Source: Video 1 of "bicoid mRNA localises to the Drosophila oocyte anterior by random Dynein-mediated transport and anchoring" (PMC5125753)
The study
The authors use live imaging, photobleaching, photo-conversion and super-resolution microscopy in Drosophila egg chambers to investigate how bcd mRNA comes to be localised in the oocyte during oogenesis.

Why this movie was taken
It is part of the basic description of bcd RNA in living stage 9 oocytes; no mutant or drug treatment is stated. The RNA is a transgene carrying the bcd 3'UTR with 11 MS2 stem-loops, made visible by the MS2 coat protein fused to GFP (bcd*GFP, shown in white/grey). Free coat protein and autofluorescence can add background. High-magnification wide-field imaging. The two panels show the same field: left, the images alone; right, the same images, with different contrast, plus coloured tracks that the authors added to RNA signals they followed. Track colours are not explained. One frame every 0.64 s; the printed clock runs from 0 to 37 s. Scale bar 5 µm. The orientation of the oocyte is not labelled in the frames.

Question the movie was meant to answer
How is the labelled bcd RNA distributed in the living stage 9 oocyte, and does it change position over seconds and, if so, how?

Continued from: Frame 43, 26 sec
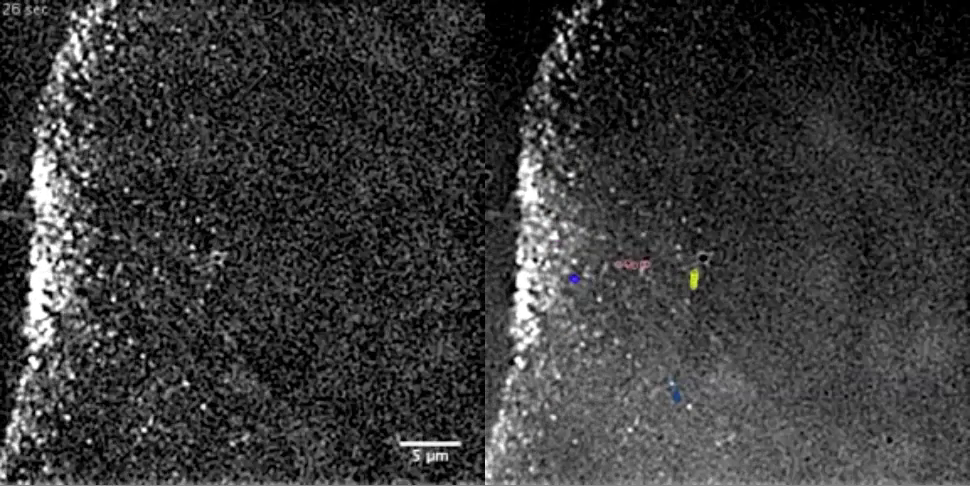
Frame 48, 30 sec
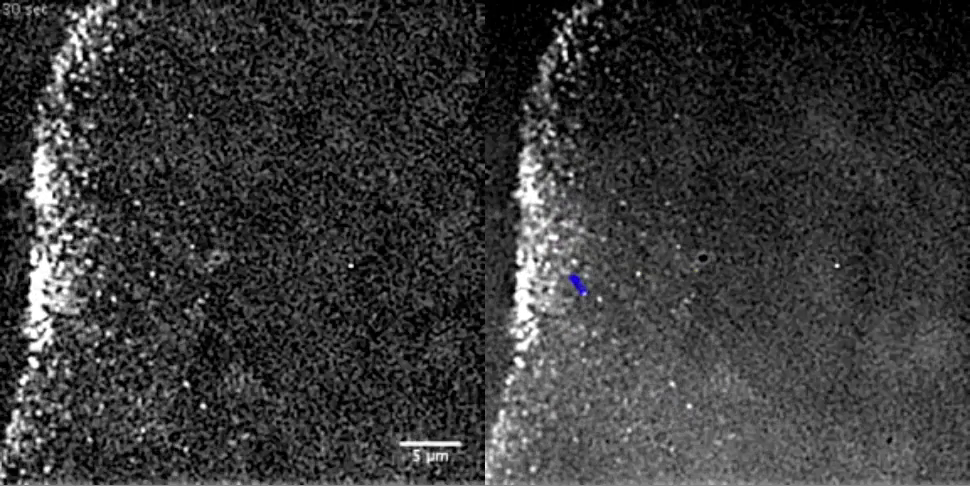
A bcd*GFP particle at the band's inner edge now moves away from the RNA-rich margin. It holds almost still, then covers about 1.3 µm over roughly 2.5 s, partly inward and partly along the margin, quicker at first and slower in the last steps. At this site transport is therefore not strictly inbound. Dynein on an oppositely oriented microtubule or a plus-end-directed motor such as kinesin could produce such a run, though constrained movement in a crowded region is not excluded.

The particle that left the group beside the ring completes a slow, straight run parallel to the margin. It has travelled about 1.9 µm in roughly 5 s (near 0.4 µm/s) in steps on one heading, then stops and remains visible after its track ends. So slow a run, on so straight a path, suits halting motor transport better than diffusion, and it too ends in retention.

The particle that had run from its partner has also stopped. Both puncta stay visible about 2.4 µm apart for some 3 s, so it is retained at its new site. Between ring and band, the punctum left where the margin-directed run began barely shifts, while the runner's fate is unknown. A very bright deep spot appears only in the latest frame, so it may be noise or a particle entering focus. The marginal pool persists.

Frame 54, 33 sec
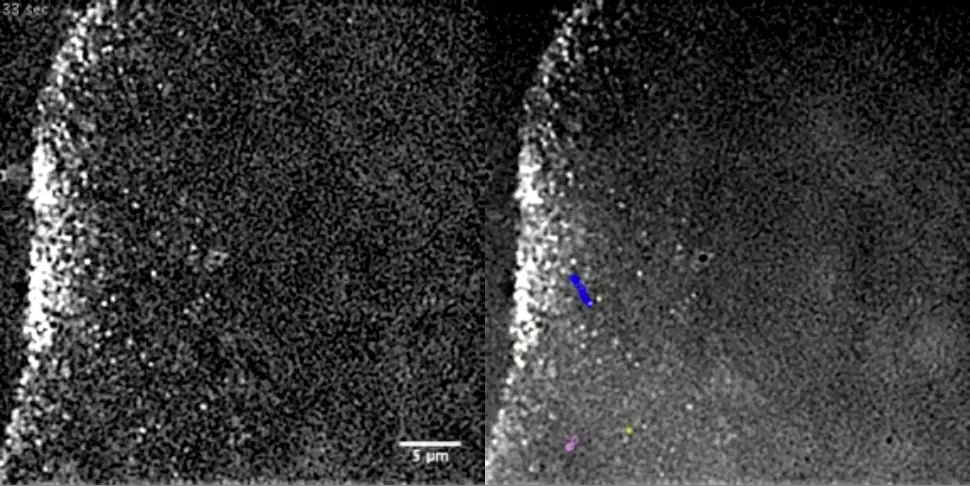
The particle that had run from its partner leaves its resting place again, so its hold at the new site was another reversible pause. It stays put for about 1.3 s, then moves roughly 0.5 µm. By the authors' track it reaches nearly 2 µm from its start within another 1.3 s or so, mostly along the margin and fastest in the last step (around 1.5-2 µm/s). Its partner stays fixed. This fits repeated dynein or other motor engagement, but the particle fades late in the run and is then lost, so that last step is less certain.

At the band's inner edge, the particle that had moved inward creeps about 0.8 µm farther over 3 s, closing on a stationary bcd*GFP neighbour. That slow pace suits halting transport or drag in a crowded mesh as well as constrained diffusion.

The very bright deep spot vanishes at once, so it was probably noise. A short oblique row of puncta near the ring and the marginal pool stay put; newer tracks are too short to interpret.

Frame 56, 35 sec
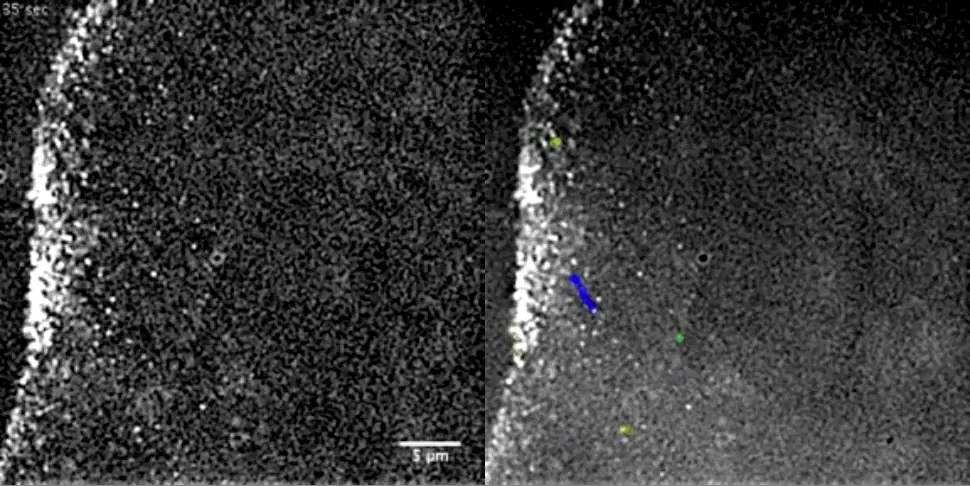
A bcd*GFP particle at the band's inner edge keeps travelling away from the RNA-rich margin, and faster than before. It covers about 0.7 µm in 1.3 s, on the same heading, partly inward and partly along the margin, so it is now roughly 3 µm from where it set out. It passes its neighbour without joining it. That neighbour and a cluster of puncta within a few micrometres stay fixed, which argues against flow. At 0.5-0.6 µm/s on one heading, slow or interrupted motor transport now looks likelier than the confined diffusion I had left open, with kinesin or dynein on an oppositely oriented microtubule both possible.

The oblique row near the ring dims in place without shifting. One of its members is the particle that came from beside the ring, and it still sits where its run ended, so its hold has lasted about 6 s. At one end of the band a streak about 2 µm long appears in the latest frame, along a line where separate puncta were already visible. Aligned particles are therefore a likelier explanation than one fast particle smeared during exposure.

The stationary partner, the brightest remaining deep punctum and the marginal pool stay put. Other tracks are new or shift less than 1 µm.

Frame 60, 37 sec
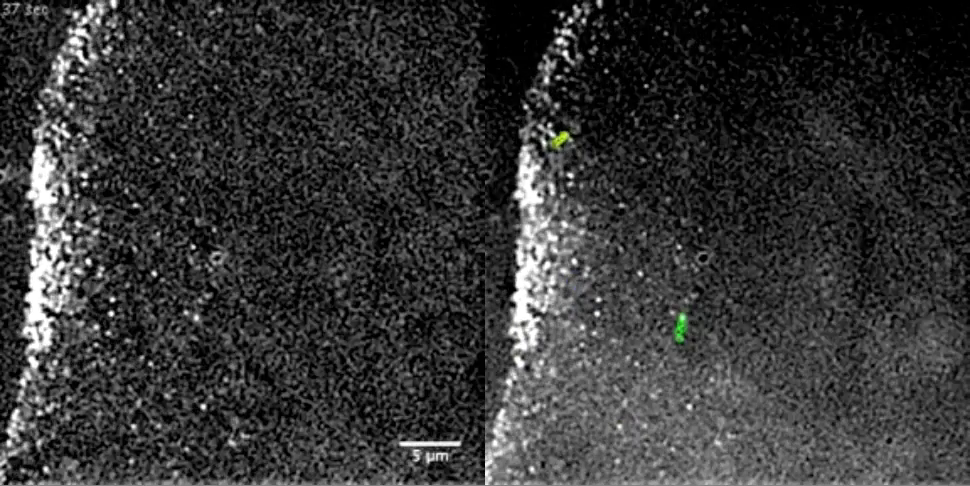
A bcd*GFP particle deep in the ooplasm, more than 10 µm from the RNA-rich margin, makes one of the steadiest runs seen here. It covers about 1.5 µm over 1.9 s in consecutive steps on nearly one heading, at about 0.7 µm/s rising to 0.9 µm/s. Such persistence favours a motor on a microtubule over confined diffusion. It moves roughly parallel to the margin, so active transport here does not by itself deliver RNA to the band.

The particle travelling away from the margin adds only about 0.3 µm, then stops and remains visible near its fixed neighbour after its track ends: another run ending in retention. A particle at the band shifts about 1 µm obliquely inward and pauses.

The stationary partner, the neighbours and the marginal band keep their places. Over 37 s, the oocyte therefore holds most of this RNA while a minority makes brief runs in mixed directions. Any small net bias towards the margin, or exchange within the band, remains unresolved.

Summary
The stage 9 oocyte holds most of its labelled bcd RNA in a dense band along one margin, probably the anterior cortex, with sparse particles in the ooplasm. The band keeps its position and general shape from 0 to 37 s. Many ooplasmic particles stay within a fraction of a micrometre for seconds, as if tethered or trapped. A minority make runs of about 1-3 µm at roughly 0.4-1.5 µm/s. Several of these visibly end in a pause, not a disappearance. Some approach the margin (3-7, 10-15 and 23-26 s), others move mainly along it (16, 24-29, 31-33 and 35-37 s), and two move away (6-9 and 27-36 s). One particle separates from a stationary partner at about 12 s, rests, returns partway by 24 s and leaves again by 26 s. Neighbours stay fixed during these runs, so bulk streaming is unlikely. In other work, bcd RNA is thought to be carried by dynein on a microtubule network with only a slight orientation bias (PMC4580948). Here, motor transport on a mixed-orientation network is probable, but neither motors nor microtubules are labelled. In a companion movie of the study, the authors mark fast tracks in the control and none after microtubule depolymerisation.

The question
The movie answers this partly. Distribution is clear: the labelled RNA is concentrated at one margin, with scattered particles inward, in every frame from 0 to 37 s. Position over seconds is also fairly clear: most resolvable RNA stays put, while a few particles make short, interrupted runs in several directions, best seen at 12-15, 24-29, 27-36 and 35-37 s. The mechanism is inferred from speed and persistence. Net bias towards the margin is not established, because tracks are few, selected by the authors, short, and limited by focus and noise; a few end on or beside puncta already present, so their last steps are doubtful. Particles inside the band are too crowded to show whether they exchange, and the axis is unlabelled.

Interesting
1. Retention looks reversible. One ooplasmic particle leaves a fixed partner, pauses for 6-7 s, reverses and runs again (12-33 s). Another runs at about 3 s, holds nearly still for almost 19 s, then runs again at about 23 s on a similar heading. Motors may compete with tethers. I am fairly confident of the movement, less of its cause. Two-colour imaging with microtubules, plus acute dynein or kinesin inhibition, would test it.

2. Puncta beside a small ring-shaped structure stay grouped for much of the movie, yet one leaves at about 24 s and travels 1.9 µm straight in 5 s before stopping. RNA could be loosely associated with an organelle, or both could be caught in the same mesh. I am confident of the departure, not of the association: one structure, of unknown identity. Organelle markers and many oocytes would show whether the association exceeds chance.

3. Some deep particles stay still more than 10 µm from the band, so retention need not require the margin. I am confident they are confined, but not what holds them; free coat protein aggregates are possible. Coat protein without tagged RNA, single-molecule FISH, and separate actin and microtubule disruption would distinguish these options.

